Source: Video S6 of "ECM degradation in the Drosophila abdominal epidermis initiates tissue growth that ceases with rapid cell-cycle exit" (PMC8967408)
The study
The authors use live imaging of Drosophila pupae, laser cuts and simulations to study how histoblasts, the progenitors of the adult abdominal epidermis, behave during development. Histoblasts lie in small nests surrounded by large larval epithelial cells (LECs).

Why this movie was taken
It is a perturbation experiment. TIMP, an inhibitor of the matrix metalloproteases that break down extracellular matrix, is overexpressed with 32B-GAL4, used here as an LEC driver. E-cad::GFP (grey) marks cell junctions. Labels and dashed outlines mark the anterior (yellow) and posterior (red) dorsal nests. The abdomen and a pupal wing were imaged at the same developmental time; the last frame, with a different field, is probably the wing part. TIMP movies were acquired every 5 min. The clock shows hours after puparium formation (hAPF): 16:00 in the first frame, 18:45 in the last. It probably restarts between parts, so read it in each frame. The scale bar length is not stated for this movie.

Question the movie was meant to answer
With TIMP overexpressed, what do the histoblasts do over pupal time, and what do the cells of the pupal wing do?

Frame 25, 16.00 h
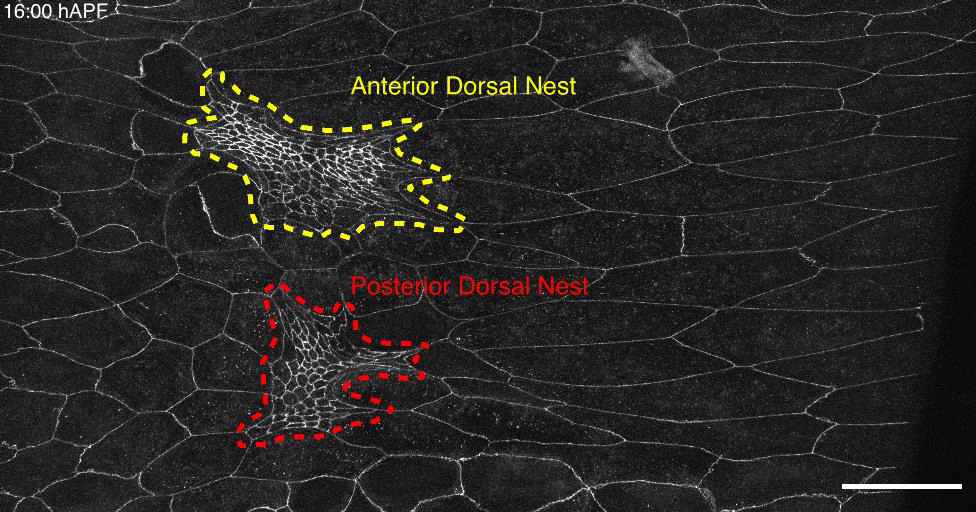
The abdominal epidermis of this pupa is being rebuilt from two small nests of diploid histoblasts embedded in a continuous sheet of giant, polyploid LECs. In normal pupae, histoblasts go through rapid early divisions without much growth between them, then the nests expand, spread and fuse while LECs leave the epithelium basally and die. The sheet rests on a basal extracellular matrix that may restrain it. TIMP should keep this matrix intact by blocking metalloproteases, testing whether matrix breakdown is needed for the nests to expand. The wing, not in this field, offers a second epithelium to compare.

At 16:00 hAPF replacement has barely begun here. E-cad::GFP outlines many small, crowded histoblasts, consistent with earlier divisions, but the anterior and posterior nests are still separated by intact LECs. Each nest draws out into points that run into LEC-LEC junctions, and the histoblasts there are narrow and stretched along the point. This suggests that the nest edge is being pulled by its neighbours at these corners, though active crawling between LECs could look similar; only a cut would measure tension. The LECs toward the dorsal midline are themselves long and aligned with many of these points. One frame cannot yet show whether expansion is blocked or merely starting.

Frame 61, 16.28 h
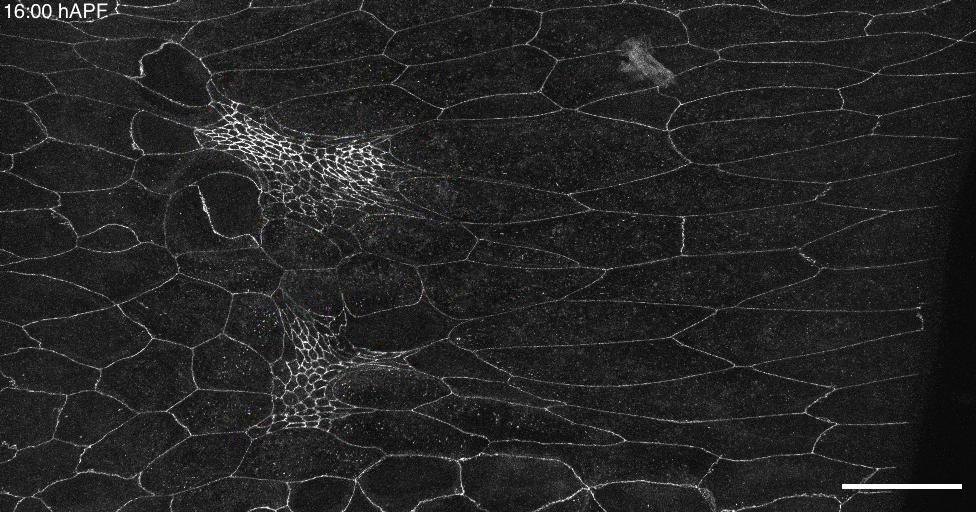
The epidermis has not advanced in time: the clock still reads 16:00 hAPF, and every histoblast and LEC junction sits where it did, with only the outlines removed. This therefore says nothing yet about whether TIMP blocks nest expansion.

The uncovered tissue does show the nest edges better. Between their points, the nests are indented by the rounded ends of neighbouring LECs, while the histoblasts in the points taper into slender strips continuous with LEC-LEC junctions. A boundary pulled outward at these corners would look like this, although LECs pressing in between them could contribute. E-cad::GFP is strongest among the small, tightly packed cells of the anterior nest and weaker along its posterior edge, where the outlined cells are larger. Denser junctions probably explain much of that contrast, so it need not mean stronger adhesion per junction.

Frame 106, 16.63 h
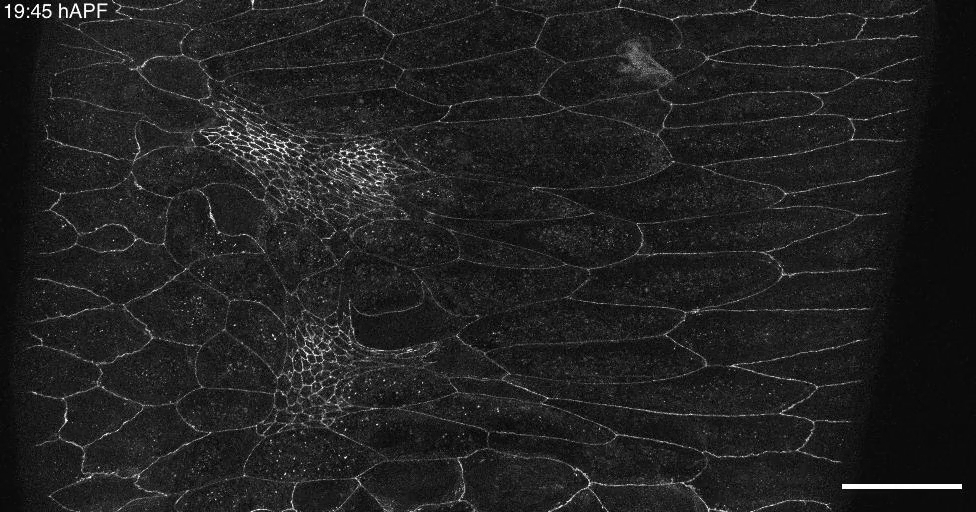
The histoblast nests gain no ground over 3 h 45 min, and their cells show no sign of dividing. At 19:45 hAPF the anterior and posterior nests are still small and separated by LECs. In the study's unperturbed movie the two nests touch by 18:20 and have fused by about 19:20, so this is a failure to expand rather than a late start. There, histoblasts round up for mitosis repeatedly between 16:20 and 17:20; here I see none do so while the mesh is sharp, which suggests that TIMP stops proliferation as well as spreading.

The tissue is not frozen. Dorsal histoblasts of the anterior nest look more compact as its drawn-out points fade, so their crowding need not mean division. The posterior nest's dorsal point lengthens slightly between LECs, and a small LEC between the nests loses apical width. On the dorsal side, LEC ends shift toward the nests, most near the midline and hardly at all beside the nests, while the ventral LECs stay put. LEC shortening could explain this, but the imaged field also darkens at both sides, so changing body curvature may contribute. More E-cad::GFP puncta appear in LECs, perhaps internalised cadherin.

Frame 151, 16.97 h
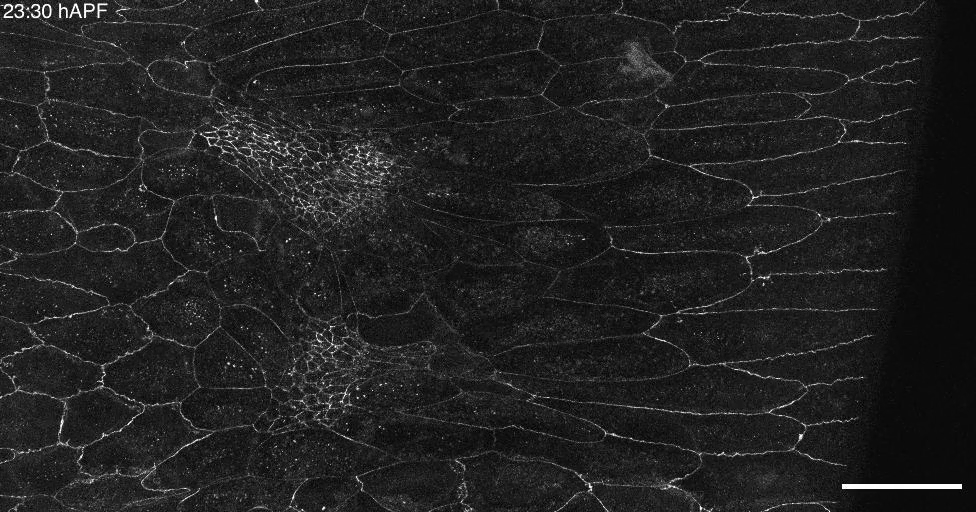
Expansion of the histoblast nests stays stalled as the clock runs to 23:30 hAPF, when the nests of the study's unperturbed movie have already fused and spread far into the LEC territory. The anterior nest keeps its ventral tip against the same LEC neighbours, and neither nest has enlarged. This strengthens the case that intact matrix holds them back, though it does not show how. Junctional E-cad::GFP falls in both nests, by roughly a quarter since 16:00, while LEC junctions become no dimmer, so bleaching alone does not explain it. Posterior-nest cells that stay sharp are no smaller and none rounds up, so further division is an unlikely reason for the finer mesh; cadherin turnover or a local change of depth remains possible.

LECs keep remodelling around the nests. One beside the posterior nest narrows along the body axis but remains in the sheet, so it may be constricting or squeezed, and I see no completed extrusion. Faint, stretched junctions now fan from the nests between LECs, consistent with continued pulling at the corners. Dorsal LEC junctions keep drifting toward the nests although the dorsal limit of the imaged volume has stopped retreating, so the LECs are probably shortening rather than only turning with the body surface.

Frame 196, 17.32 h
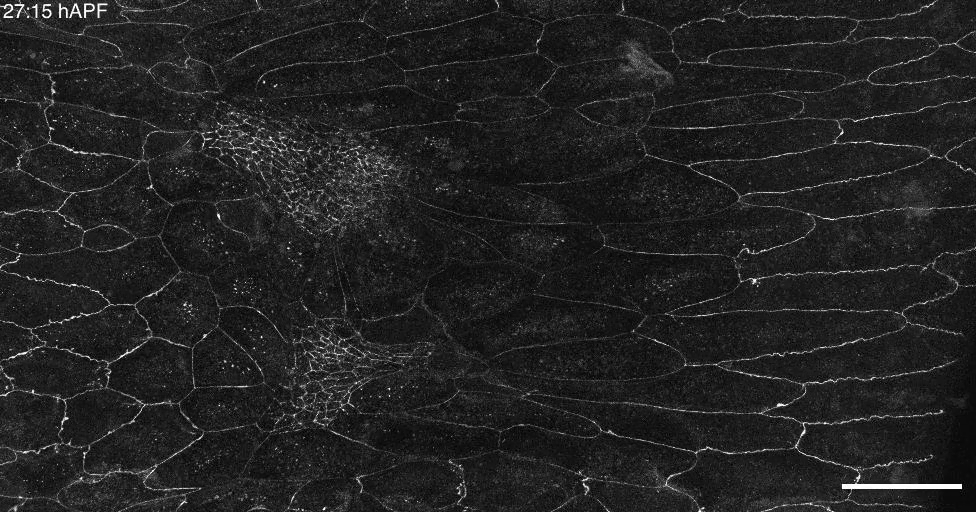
The histoblast nests remain locally confined as the clock reaches 27:15 hAPF, long after the anterior and posterior nests have fused in the study's unperturbed movie and by an age when histoblasts there have covered most of the field. Here LECs still separate them, and neither footprint has grown. The pupa has had time to progress, so a block or severe delay now looks more likely than a late start, consistent with persistent matrix restraining the nests.

Inside the anterior nest, E-cad::GFP outlines a finer, increasingly granular mesh, most of all dorsally. I see no cell round up for mitosis, so focus or loss of junctional cadherin explains this better than division. The posterior nest keeps its dorsal point of slender cells between LECs, a shape consistent with sustained pulling. The narrowed LEC beside that point stays fully outlined in the sheet. A smaller LEC between the nests loses part of its outline, and I cannot tell extrusion from fading junctions.

Toward the dorsal midline, LECs seem to lengthen, but their existing vertices have almost stopped moving while more distal junctions come into view. A change in what the imaged volume includes, perhaps from body curvature, explains this better than growth. The vertices do not return to their former places, so the earlier drift toward the nests was probably real LEC shortening.

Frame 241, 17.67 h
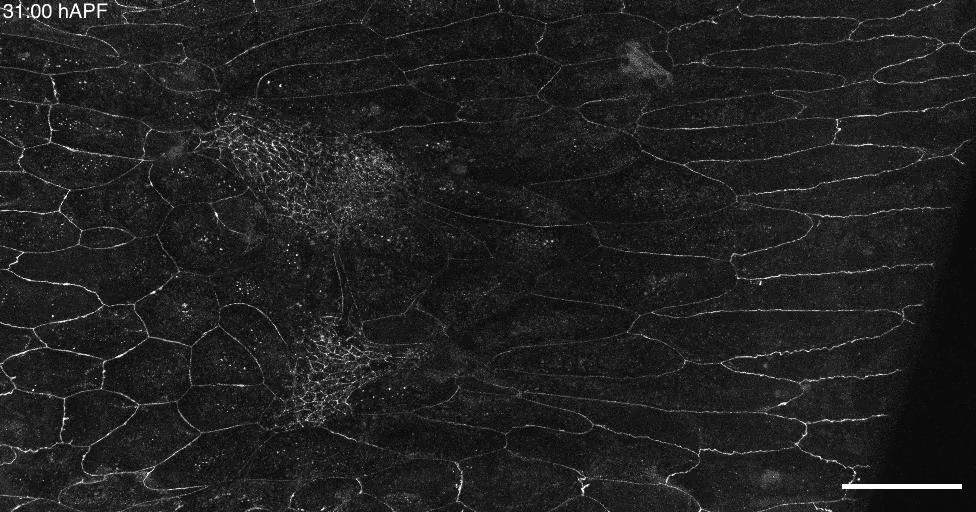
The histoblast nests are still trapped at 31:00 hAPF. In the study's unperturbed movie histoblasts fill the field by about this age, yet here neither footprint has grown and LECs still separate them. The surrounding LECs mostly keep the same neighbours and I see no clear extrusion, so both sides of the replacement, histoblast spreading and LEC removal, appear stalled. This fits matrix retained under TIMP, although a general developmental delay remains possible without the wing for comparison.

The fine junctional mesh of the anterior nest grows more granular and the posterior nest's dorsal point becomes less distinct. LEC junctions nearby stay bright, so E-cad::GFP turnover within the nests or a local loss of focus is likelier than bleaching, and no mitotic rounding supports continued crowding by division. Two thin, drawn-out junctions still link the nests, consistent with tension but not proof of it.

The LECs near the midline have not retracted: their remaining vertices stay put while their far ends vanish within one 5 min step, between 29:15 and 29:20. That is too abrupt for tissue movement, so the imaged volume, or the body within it, has probably shifted.

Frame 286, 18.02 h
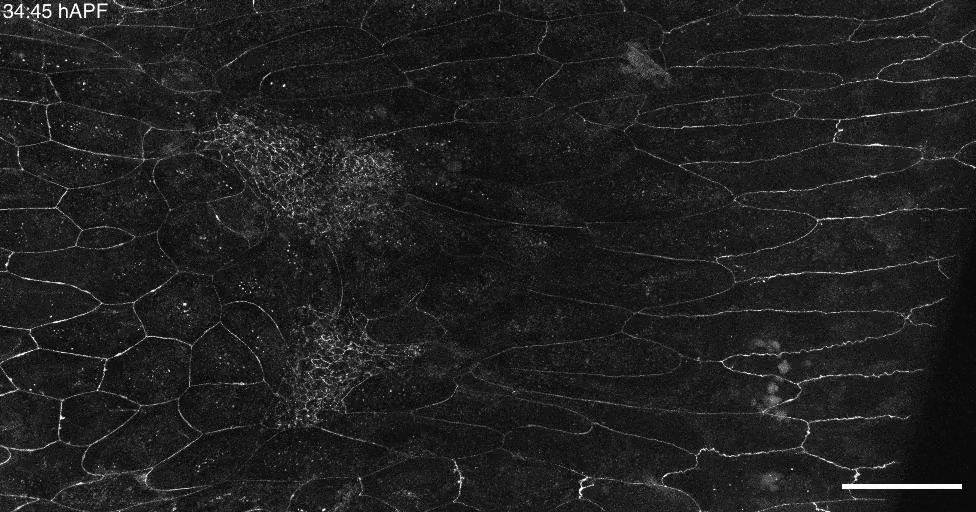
The block on replacement holds to 34:45 hAPF: neither histoblast nest has enlarged and LECs still separate them, when histoblasts fill the field in the study's unperturbed movie. The LECs keep their neighbours and I see no extrusion. With no visible catch-up over nearly 19 h, a brief delay is less likely, though the wing is still needed to judge general development.

The new activity is near the dorsal midline. Small rounded bodies, only a few at 31:00, gather there by 31:35, become most numerous around 32:15 to 32:50, then regroup into a looser chain. They lie across LEC junctions without breaking or displacing them, so they are probably motile cells beneath the sheet, perhaps haemocytes (macrophages) carrying fluorescent debris. A similar cluster appears among the dorsal LECs of the unperturbed movie at 25:50, so they need not be a response to TIMP. Fragments of a dying LEC are less likely, because no outline there is lost.

The far LEC ends gradually return to view while their vertices stay put, supporting a change in the imaged volume as the reason they vanished. Of the thin junctions linking the nests, one is still traceable.

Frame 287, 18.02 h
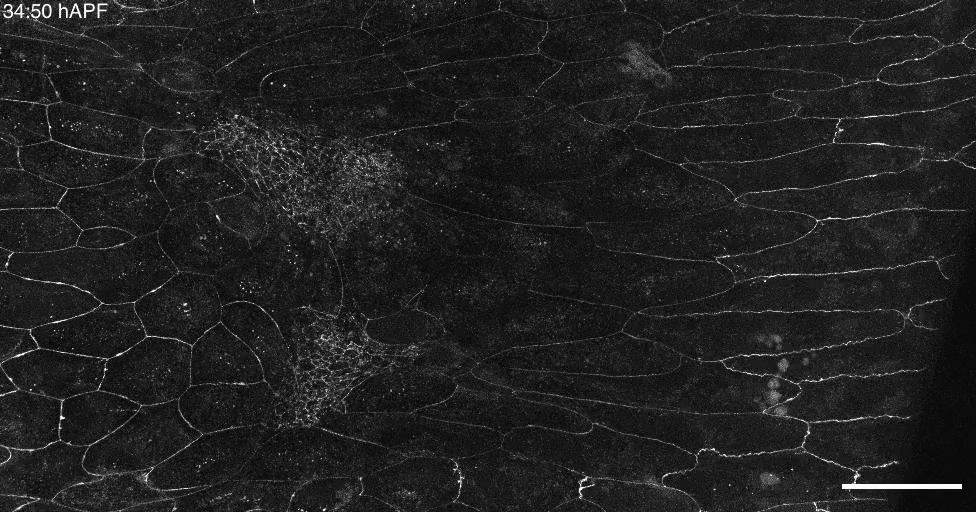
The epidermis stays blocked. Only 5 minutes pass, to 34:50 hAPF, and both histoblast nests keep their footprints, with the LECs between them still in place. This interval is too short to strengthen the case for a matrix block.

The rounded bodies near the dorsal midline remain a loose chain and shift slightly toward the anterior by unequal amounts, while the LEC vertices beside them stay fixed. A small body off the chain becomes clearer. Movement independent of the junctions supports their lying outside the junctional plane, probably as haemocytes beneath the sheet, although flow in the body cavity could also carry them.

The histoblast mesh and an LEC border beside the posterior nest's dorsal point look crisper, too quickly for much rebuilding, so focus probably explains it. The thin junction between the nests is still traceable in both frames.

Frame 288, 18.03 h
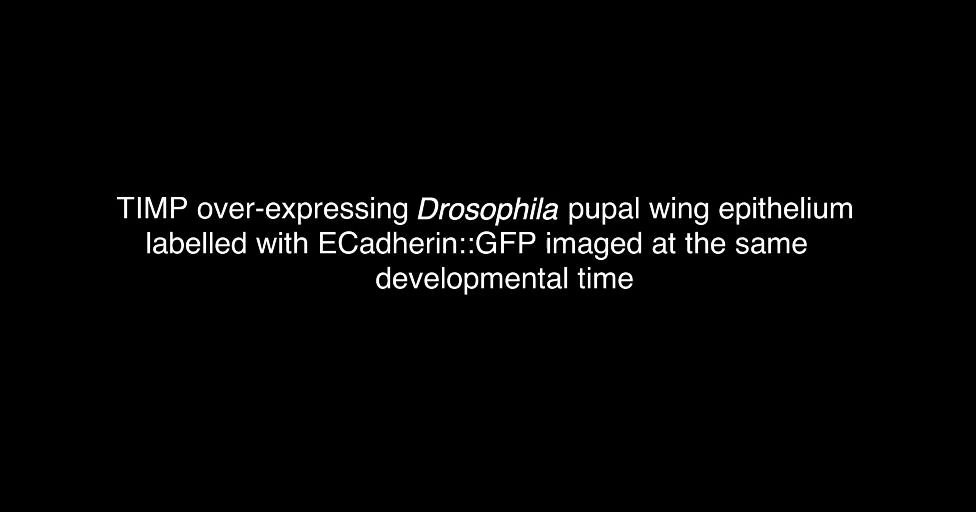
No tissue is shown at this moment: a title card ends the abdominal part and introduces the wing epithelium, also described as TIMP-overexpressing and imaged at the same developmental time. The last abdominal evidence is therefore the state at 34:50 hAPF, with both histoblast nests confined and LECs still between them.

The wing can test the remaining alternative, a general developmental delay. In normal pupae at these ages, wing cells flow, divide, elongate and exchange neighbours before settling into more regular packing. If wing cells go on doing this, the pupa is alive and progressing, and the abdominal block is more likely local to histoblasts, LECs and their matrix. If the wing also stalls, delay or a wider effect of TIMP would both fit, since in other work early wing expansion also needs matrix removal. How strongly 32B-GAL4 drives TIMP in this wing is not shown, so normal behaviour would not prove that wing cells can do without metalloproteases.

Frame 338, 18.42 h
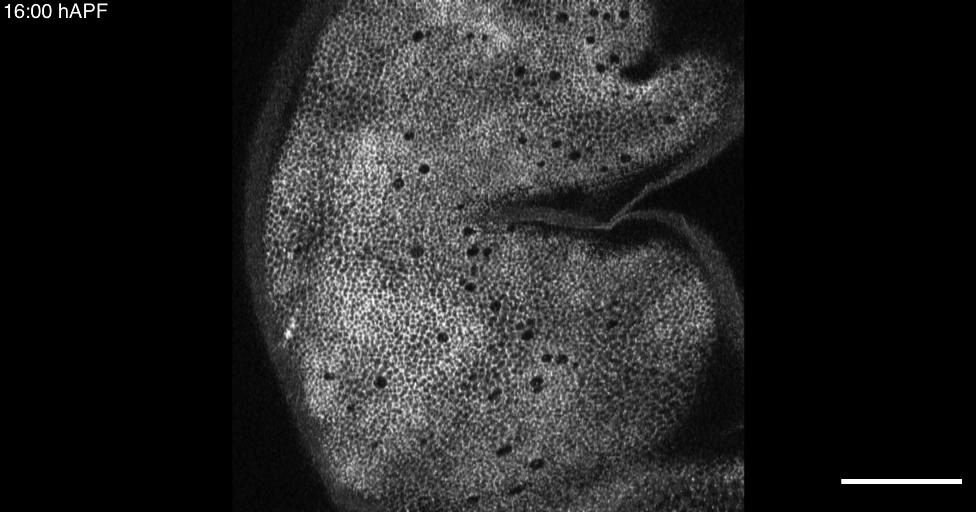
The wing of a TIMP-overexpressing pupa is a living, continuous epithelium at 16:00 hAPF, the clock having restarted, and its cells are probably dividing. E-cad::GFP outlines thousands of small, tightly packed cells. Scattered among them are larger, rounded, dark profiles, some in close pairs. These are probably mitotic cells, which round up and widen apically, and the pairs may be new daughters, since normal wings go through a roughly synchronised final cell cycle between 12 and 24 hAPF [PMC5155522]. The histoblast nests at the same age contained no such profiles. Sensory precursors or dying cells could account for some, and only following them will tell.

Uneven E-cad::GFP across the wing probably reflects curvature and focus more than differences in adhesion. A deep cleft separates two lobes of tissue; it could be normal hinge anatomy or incomplete flattening under TIMP, and without a control I cannot choose.

One frame cannot show flow or neighbour exchange, so it does not yet exclude developmental delay in the abdomen. Continued division and movement would argue against a general arrest.

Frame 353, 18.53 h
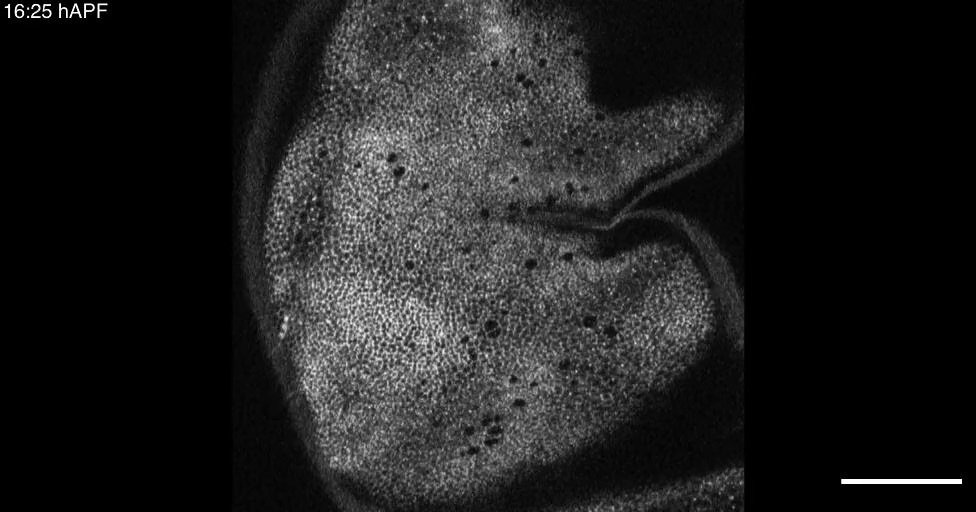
The wing epithelium is active, and cells are probably dividing across it. Within 25 minutes most of the large rounded profiles are replaced by others elsewhere in the sheet, while the surrounding E-cad::GFP network stays continuous. Mitotic rounding has about this lifetime; sensory precursors should persist, so they are now an unlikely explanation for most of the profiles. Toward the outer margin, a single rounded cell at 16:15 is followed by a close pair nearby at 16:25, plausibly its daughters, though the frames are too widely spaced to be certain.

The tissue also changes position, mostly before 16:15. One lobe closes up against the cleft as the notch on its other side widens, and the opposite lobe's outer edge retracts. The surrounding envelope, probably cuticle, stays fixed, which argues against whole-sample drift. Hinge contraction or body-fluid movement could shift the wing like this, but a change in depth could contribute, so I would not call it tissue flow yet. Ongoing division would argue against general arrest.

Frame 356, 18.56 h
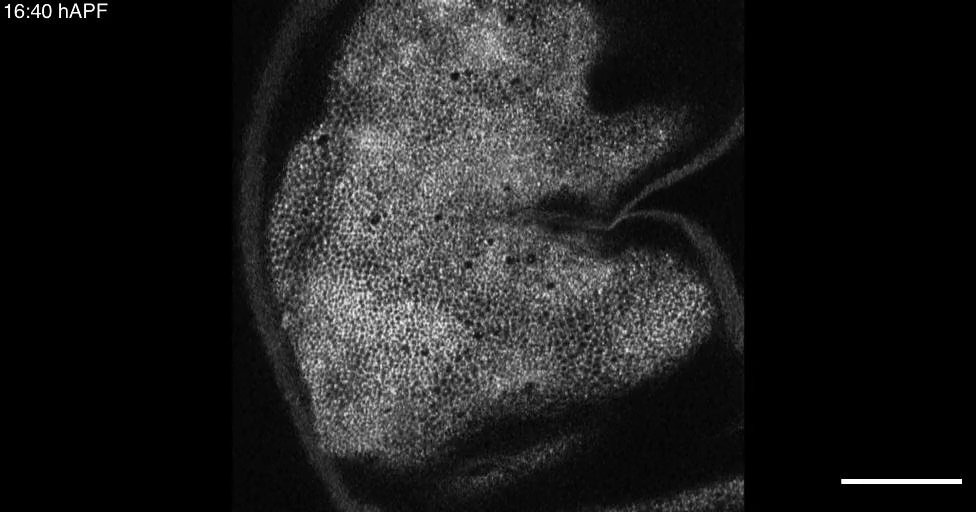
Wing cells keep dividing, probably, and some can now be followed. Near the cleft, several rounded cells stay in the same place among their neighbours from 16:30 to 16:40 and some shrink, as expected when a mitotic cell divides and its daughters narrow apically. One large profile there at 16:25 gives way to a close pair at 16:30, plausibly a division. Fewer rounded cells remain by 16:40, but the group near the lower wing margin disappears as that region changes, so depth may contribute and I would not infer a fall in division rate.

The wing surface is also reshaping. The lower margin recedes steadily, and by 16:40 a dark gap separates it from a strip of epithelium, while the tip of the lobe above the cleft shortens. The fixed envelope and nearly still cells near the cleft argue against drift. A fold forming, or the edge curving out of the imaged plane, fits better than directed tissue flow; I see no clear neighbour exchange.

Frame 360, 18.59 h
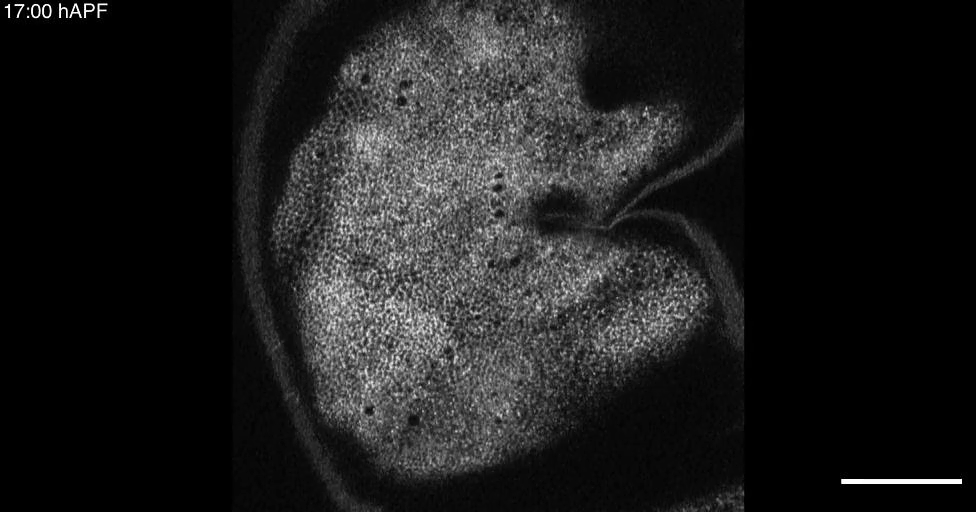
The wing epithelium keeps producing short-lived rounded cells, so division is probably continuing at an age when the abdominal histoblasts of a TIMP pupa showed no mitotic rounding at all. TIMP overexpression is therefore probably not stopping division throughout the animal. A large profile at 16:45 is gone or much reduced by 16:50; others appear near the lower margin at 16:55, and most are replaced by 17:00, fitting mitotic rounding followed by division.

A different set persists. A pair near the cleft stays in place throughout, and a row beside the cleft's inner end becomes clear by 16:50 and holds to 17:00. This weakens my reading of that group as simply mitotic: some are probably sensory precursors.

The gap at the lower margin fills with continuous epithelium by 16:45, so it was a transient fold or depth effect, not a lasting retraction. The lower distal edge then draws away from the fixed envelope, while the pit at the cleft opens. Hinge contraction could pull this way, but curvature could too; neighbour exchange remains unresolved.

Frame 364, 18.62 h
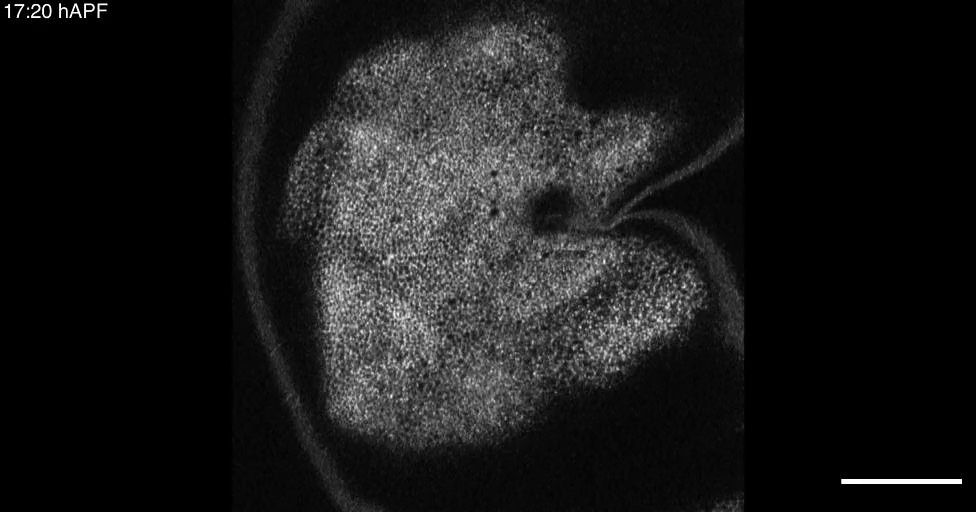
The wing epithelium completes some divisions, and then rounded cells become rare. Near the lower margin, a rounded cell at 17:00 becomes a blurred, two-lobed profile at 17:05 and is gone by 17:10, plausibly a division. A close pair that appears nearby at 17:05 becomes one elongated dark profile by 17:10 and closes by 17:15, as narrowing daughters might. By 17:20 few such cells remain even where junctions stay clear, so a real lull is likely, though 20 minutes cannot show that the division wave is ending.

Beside the cleft, the outer two of the row persist while those between disappear. The persistent pair is probably sensory precursors; the others may have been mitotic.

The visible sheet shrinks at its upper, distal and lower edges, while cells near the cleft barely move. Hinge contraction could pull the distal edge inward, but loss on several sides fits increasing curvature or depth at least as well. Neighbour exchange remains unresolved.

